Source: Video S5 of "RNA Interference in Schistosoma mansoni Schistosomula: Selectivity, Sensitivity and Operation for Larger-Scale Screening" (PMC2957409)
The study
The authors work out conditions for RNA interference in schistosomula, the young larval stage of the parasitic flatworm Schistosoma mansoni, made by mechanically shearing the tails off cercariae. Before the RNAi work they compared seven defined culture media for keeping the larvae.

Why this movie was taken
It is one of seven matching recordings, one per medium. Here wild-type larvae (Puerto Rican isolate, no dsRNA) were kept in M199 with Earle's Salts plus 5% serum, penicillin and streptomycin, at 37°C and 5% CO2, 200–300 per well of a 96-well plate. The time-lapse was taken on day 7 of incubation. Single panel, transmitted-light colour camera image, inverted microscope, 10× objective; no fluorescent marker or stain. The larvae were assessed for translucency, shape and motility. No clock or scale bar is visible in the two frames seen; frame interval and total duration are not stated.

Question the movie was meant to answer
What are the shape, translucency and movement of schistosomula after a week in this medium?

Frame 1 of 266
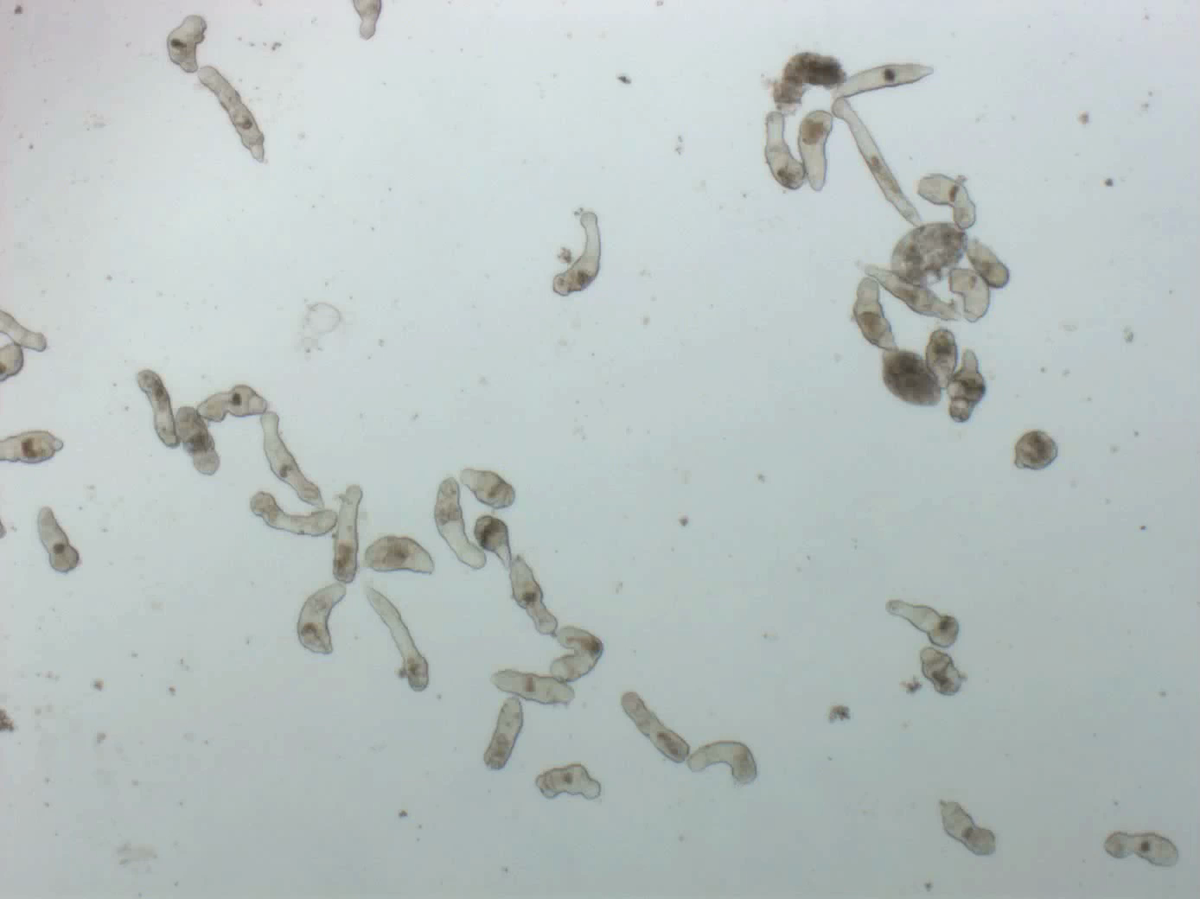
Each schistosomulum is a tailless young fluke: a syncytial tegument wraps circular and longitudinal muscle (PMC9062357), a nervous system, an oral and a ventral sucker, and a developing gut. In schistosomes generally, circular muscle squeezes the body long and thin, longitudinal muscle shortens it, and the suckers give purchase; the tegument takes up glucose and seals the worm from its surroundings. Inside a host these movements help the larva through skin and blood vessels. Here M199 with serum must supply its nutrients, and the movie asks whether a week in it leaves larvae clear, well shaped and moving.

Most larvae look intact on day 7, with smooth outlines and translucent bodies, which suggests that the tegument still holds and the tissues have not broken down. Their bodies range from slender and straight to short, bent or pinched at the waist, as expected if individuals were caught at different phases of contraction, though only later frames can show movement. Many contain a compact dark patch, probably gut or remaining gland material; without stain I cannot say which. A few swollen or crumpled granular bodies in the upper cluster look dead or dying; heavy granulation and a rough outline are standard signs of death in cultured schistosomula (PMC6375649). The isolated rounded larva nearby is also dark, but it has a sharp wall and a small pointed tip, so it could simply be strongly contracted. Larvae touch tip to tip in loose groups, which could reflect sucker contact or simple settling.

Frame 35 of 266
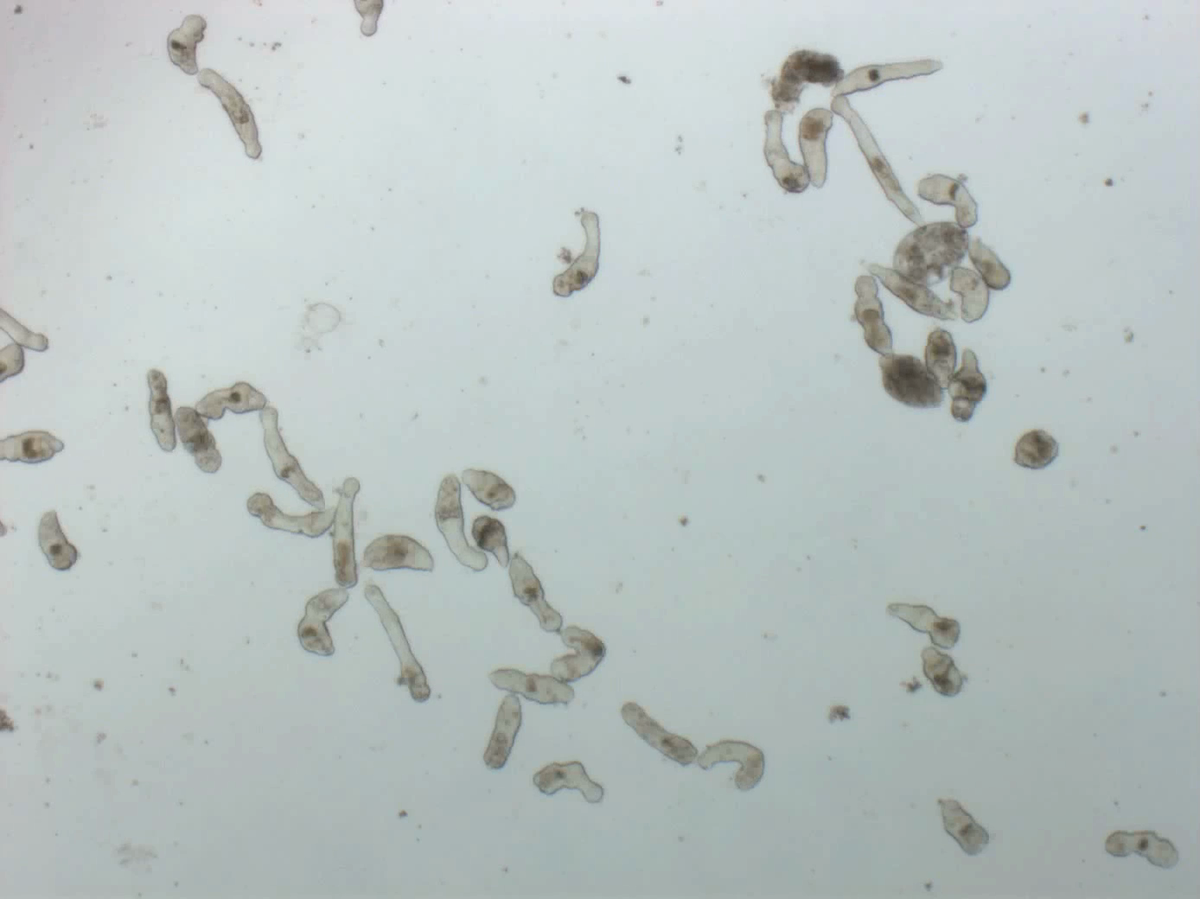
The larvae are alive and working their body-wall muscle, but they bend and stretch almost on the spot rather than crawl. In the star-shaped group, a smooth crescent-shaped larva gradually develops a waist and kinks, while its slender neighbour becomes more evenly cylindrical and slightly longer. The upright larva between them also extends, ending in a rounded knob. Further along, one curved larva curls into a hook and another pushes out a blunt arm, whereas one near the lower edge becomes shorter and broader.

Changes limited to one part of a body point to local muscle contraction: circular fibres probably narrow the waist and longitudinal fibres on one side bend the worm, with fluid and soft tissue displaced into the rest. Without firm sucker purchase on the smooth plastic, such strokes would give little net travel. The swollen granular bodies barely change, which supports the view that they are dead or dying. The intact larvae remain translucent, though several hardly moved over this interval.

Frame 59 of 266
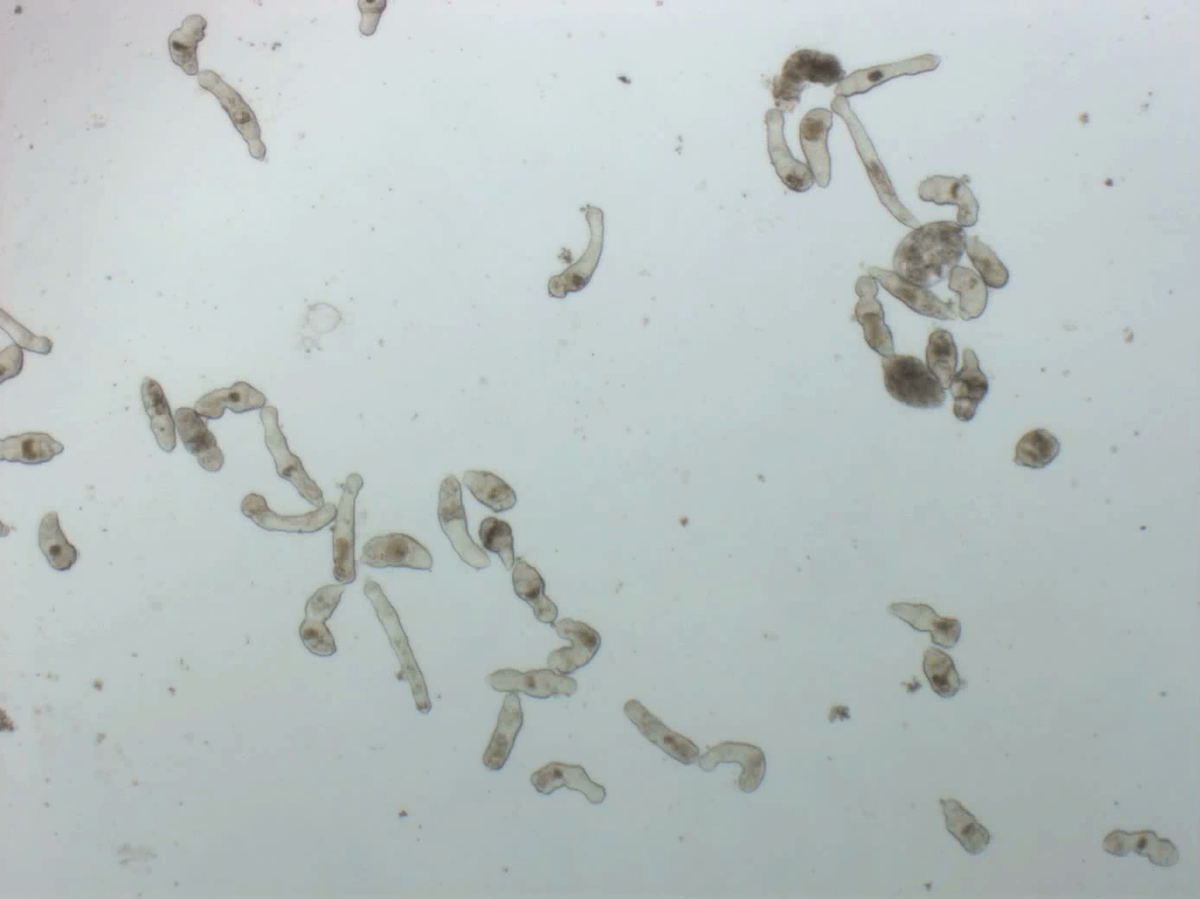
Circular and longitudinal muscle keep trading off in the intact larvae, each on its own schedule. The slender larva below the star-shaped group gradually loses the swelling near its lower end and becomes a longer, nearly even cylinder. Its knob-ended neighbour on the other side of the star, and the isolated larva, also smooth their kinks into longer arcs. The opposite happens in the chain beside the star, where one larva shortens slightly and draws in a waist between two bulges, and the kinked larva at the base of the star keeps a pronounced waist.

Relaxing a local constriction probably lets fluid and soft tissue spread along the body, while tightening circular fibres pushes them into bulges on either side. That waists can disappear argues that at least some are passing contractions rather than fixed deformities. Neighbours in contact do not move together, so each larva probably sets its own pattern. Positions shift little, and the dark granular bodies remain essentially unchanged.

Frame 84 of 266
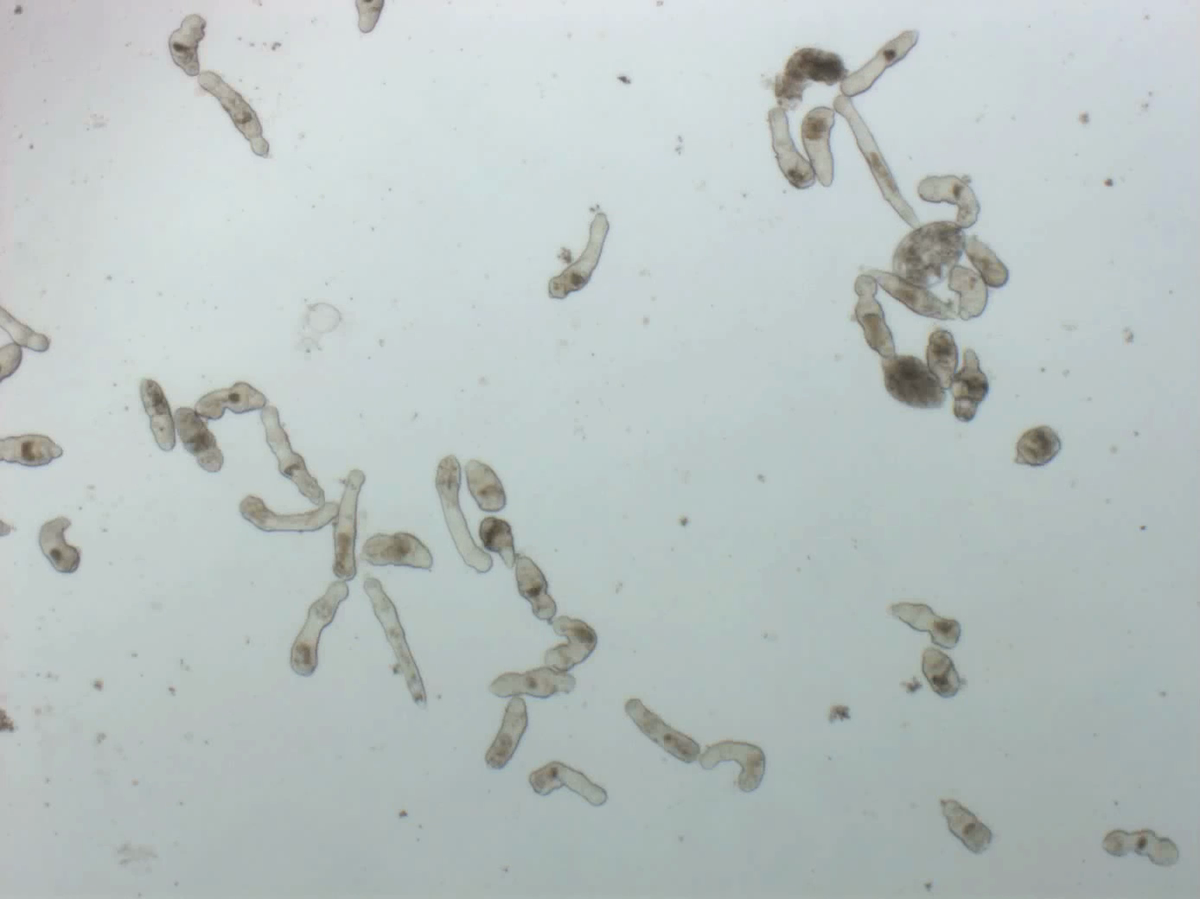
The kinked larva at the base of the star now opens out, so its deep waist and curl were contractions rather than a fixed deformity. It uncurls quickly at first, then lengthens more slowly into a straighter body with only a shallow neck and its dark contents carried in the far end. Longitudinal muscle on the bent side probably relaxes first, and circular muscle then squeezes the body longer. The curved larva beside the chain also straightens and extends.

Others bend or shorten: a larva near the edge of the group of loners folds into a C, and the one touching the dark, crumpled body in the upper cluster swings its free end while becoming shorter and thicker. That one pivots about its contact point, which could be sucker grip or simple adhesion.

The isolated rounded larva gradually becomes more oval while keeping the small pointed tip it had at the start. Such a slow change of outline favours a contracted live larva over a dead one. The swollen granular bodies stay inert.

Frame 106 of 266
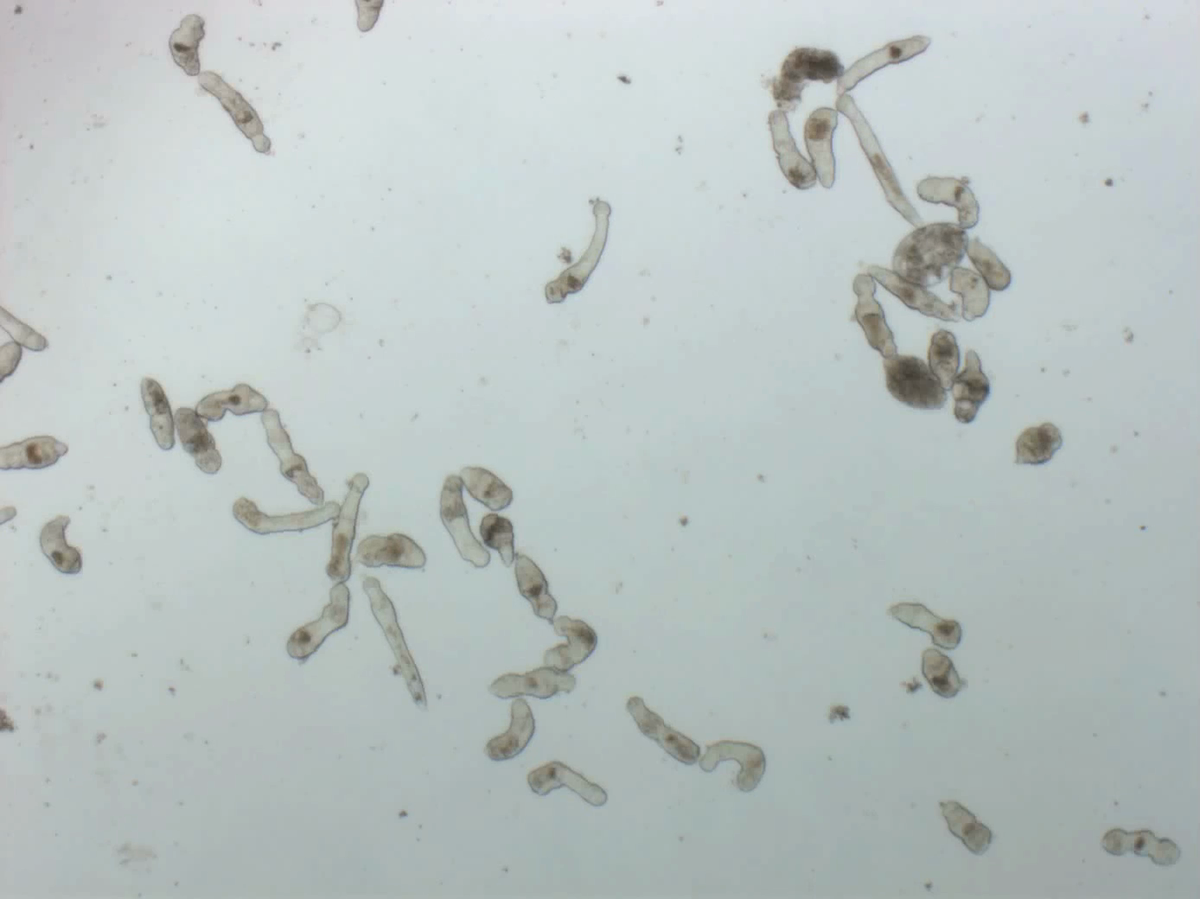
The larva beside the chain runs a reach-and-retract cycle. It first stretches longer and thinner, then bends its far tip toward its oval neighbour, meets it, and shortens into a thicker body. Circular muscle probably drives the reach and longitudinal muscle the recovery. Its dark contents shift from the tip toward mid-body, as expected if squeezing displaces soft tissue inside a closed wall. The neighbour tilts until the pair forms an arch; it may be pulled by sticking or sucker grip, or be turning itself.

The larva at the base of the star, straight earlier, gradually bends again at its neck, so that site is contracting repeatedly. The larva below the chain curls into a crescent. Meanwhile the isolated larva and the one touching the dark, crumpled body lengthen and thin, reversing the latter's shortening.

The isolated rounded larva becomes lobed, strengthening the case that it is alive. The swollen granular bodies remain inert.

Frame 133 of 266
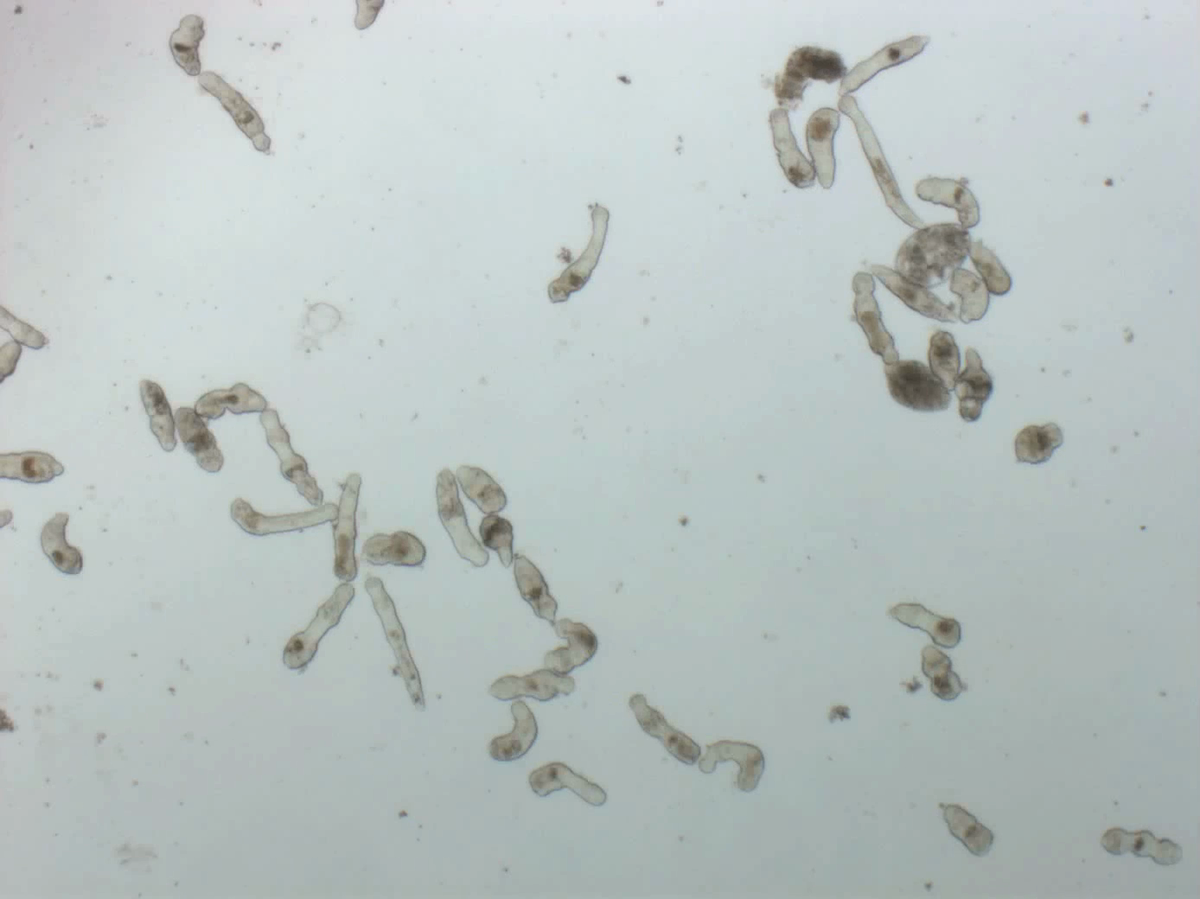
The larva at the base of the star releases its neck bend again, showing that the same region can contract and relax repeatedly. It stays bent at first, then opens fairly quickly and holds a straighter, slightly longer pose. Longitudinal muscle on the inner side of the bend probably relaxes while circular muscle keeps the neck slender. The stout larva beside the star does the reverse: it shortens, and the shallow notch already in its wall deepens into a fold.

The larva beside the chain also starts to extend again: its upper end narrows and pulls clear of its oval neighbour. That separation argues against a permanent attachment, though it cannot distinguish a released sucker from weak adhesion. In the upper cluster, the long slender larva bows slightly. The isolated rounded larva pushes its pale lobe out further behind a deeper constriction, the clearest sign so far that it is alive.

Most other larvae make only small adjustments, and the swollen granular bodies stay inert. Day-7 motility is therefore real but slow, uneven between individuals, and still produces little travel.

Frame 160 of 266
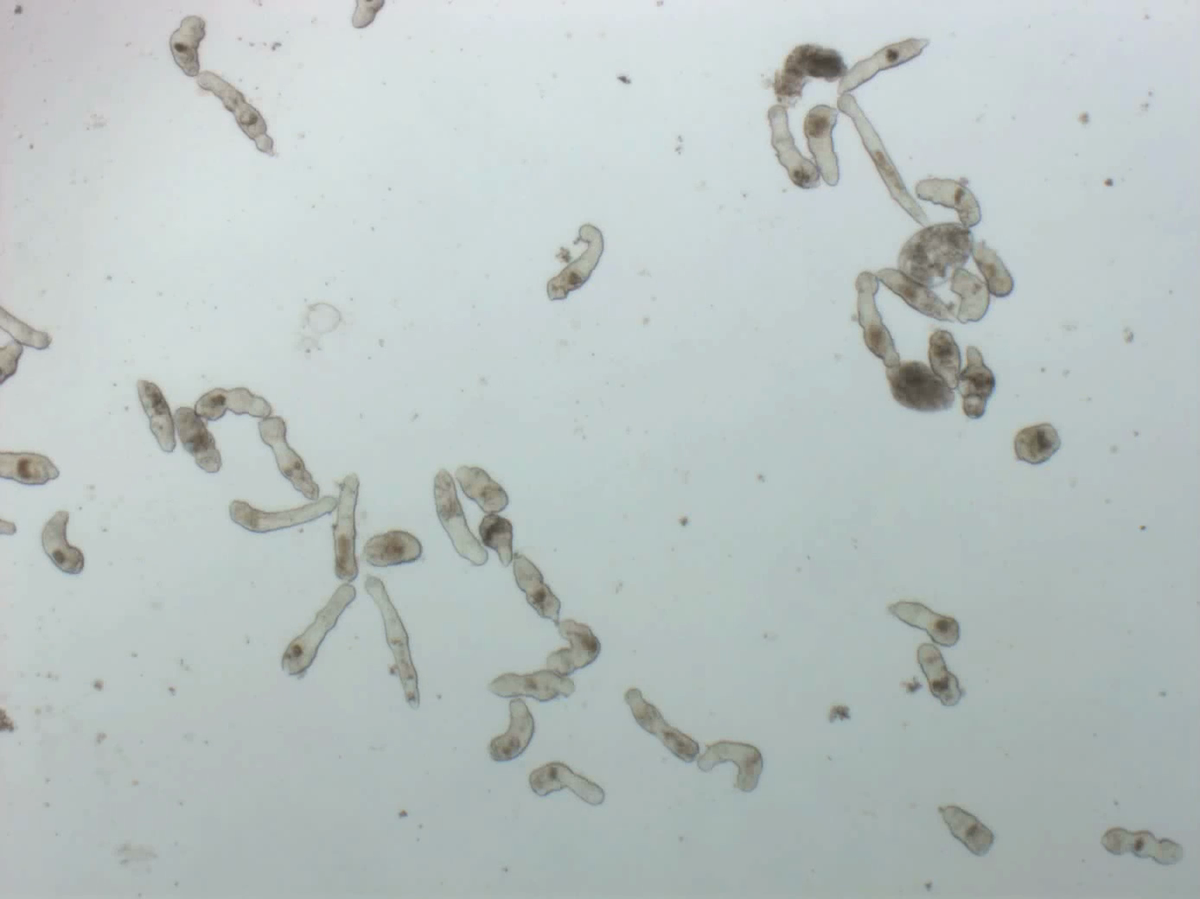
The isolated larva bends one end sharply while the rest of its body holds nearly still. It stays a long, gentle arc for most of the interval, then its knobbed tip folds over within about three frames and holds as a hook. Longitudinal muscle along the inner side of that end probably shortens, and the dark-patched opposite end acts as a steadier base. The bend could be a searching movement, but its purpose cannot be judged here.

Elsewhere, the larva touching the lower dark granular body gradually narrows above and bulges around its dark contents, which shift toward that body, as expected if circular muscle squeezes soft tissue along a closed wall. In the arched chain that leads into the star, the straight larva pinches a round bead off its upper end, and the dark contents of its curved neighbour move the other way, toward that worm's far end. The compact lower member of the pair among the loners lengthens, while the paired larva at the far edge becomes beaded by shallow constrictions. The stout larva beside the star loses its notch, so that fold was reversible. The isolated rounded larva draws its lobe back in. The swollen granular bodies remain inert.

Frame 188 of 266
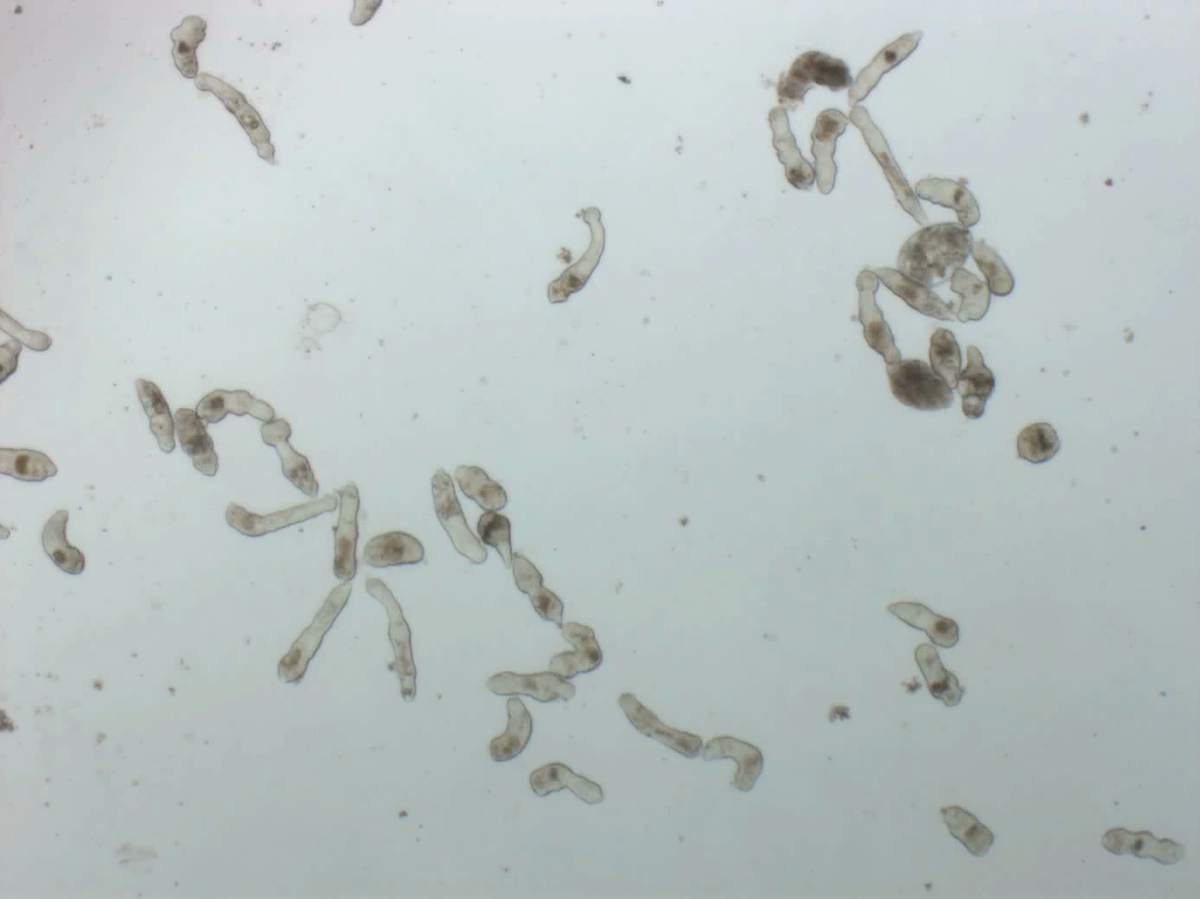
The isolated larva undoes its hook and reaches again, so that bend was one phase of a bend-and-extend cycle. Its tip opens mostly early in the interval, then the body lengthens slowly and draws in a narrow neck behind a small knob, while the dark-patched end stays in place. Longitudinal muscle on the inner side probably relaxes, and circular muscle then thins the free end. This recovery takes ten times as many frames as the bend did. The knob could be the oral-sucker region, but this magnification does not settle which end is the head.

Constriction is forming or holding in some larvae and releasing in others. The straight larva of the arched chain keeps the round bead at its upper end and sharpens the neck beneath it, and a chain member deepens its waist into two lobes. By contrast, the beaded larva of the far pair and the larva below the chain smooth out and lengthen, which supports their beading as reversible muscle tone rather than damage. In the upper cluster, the long slender larva shortens slightly as the larva touching its end swings to a steeper angle. The swollen granular bodies remain inert.

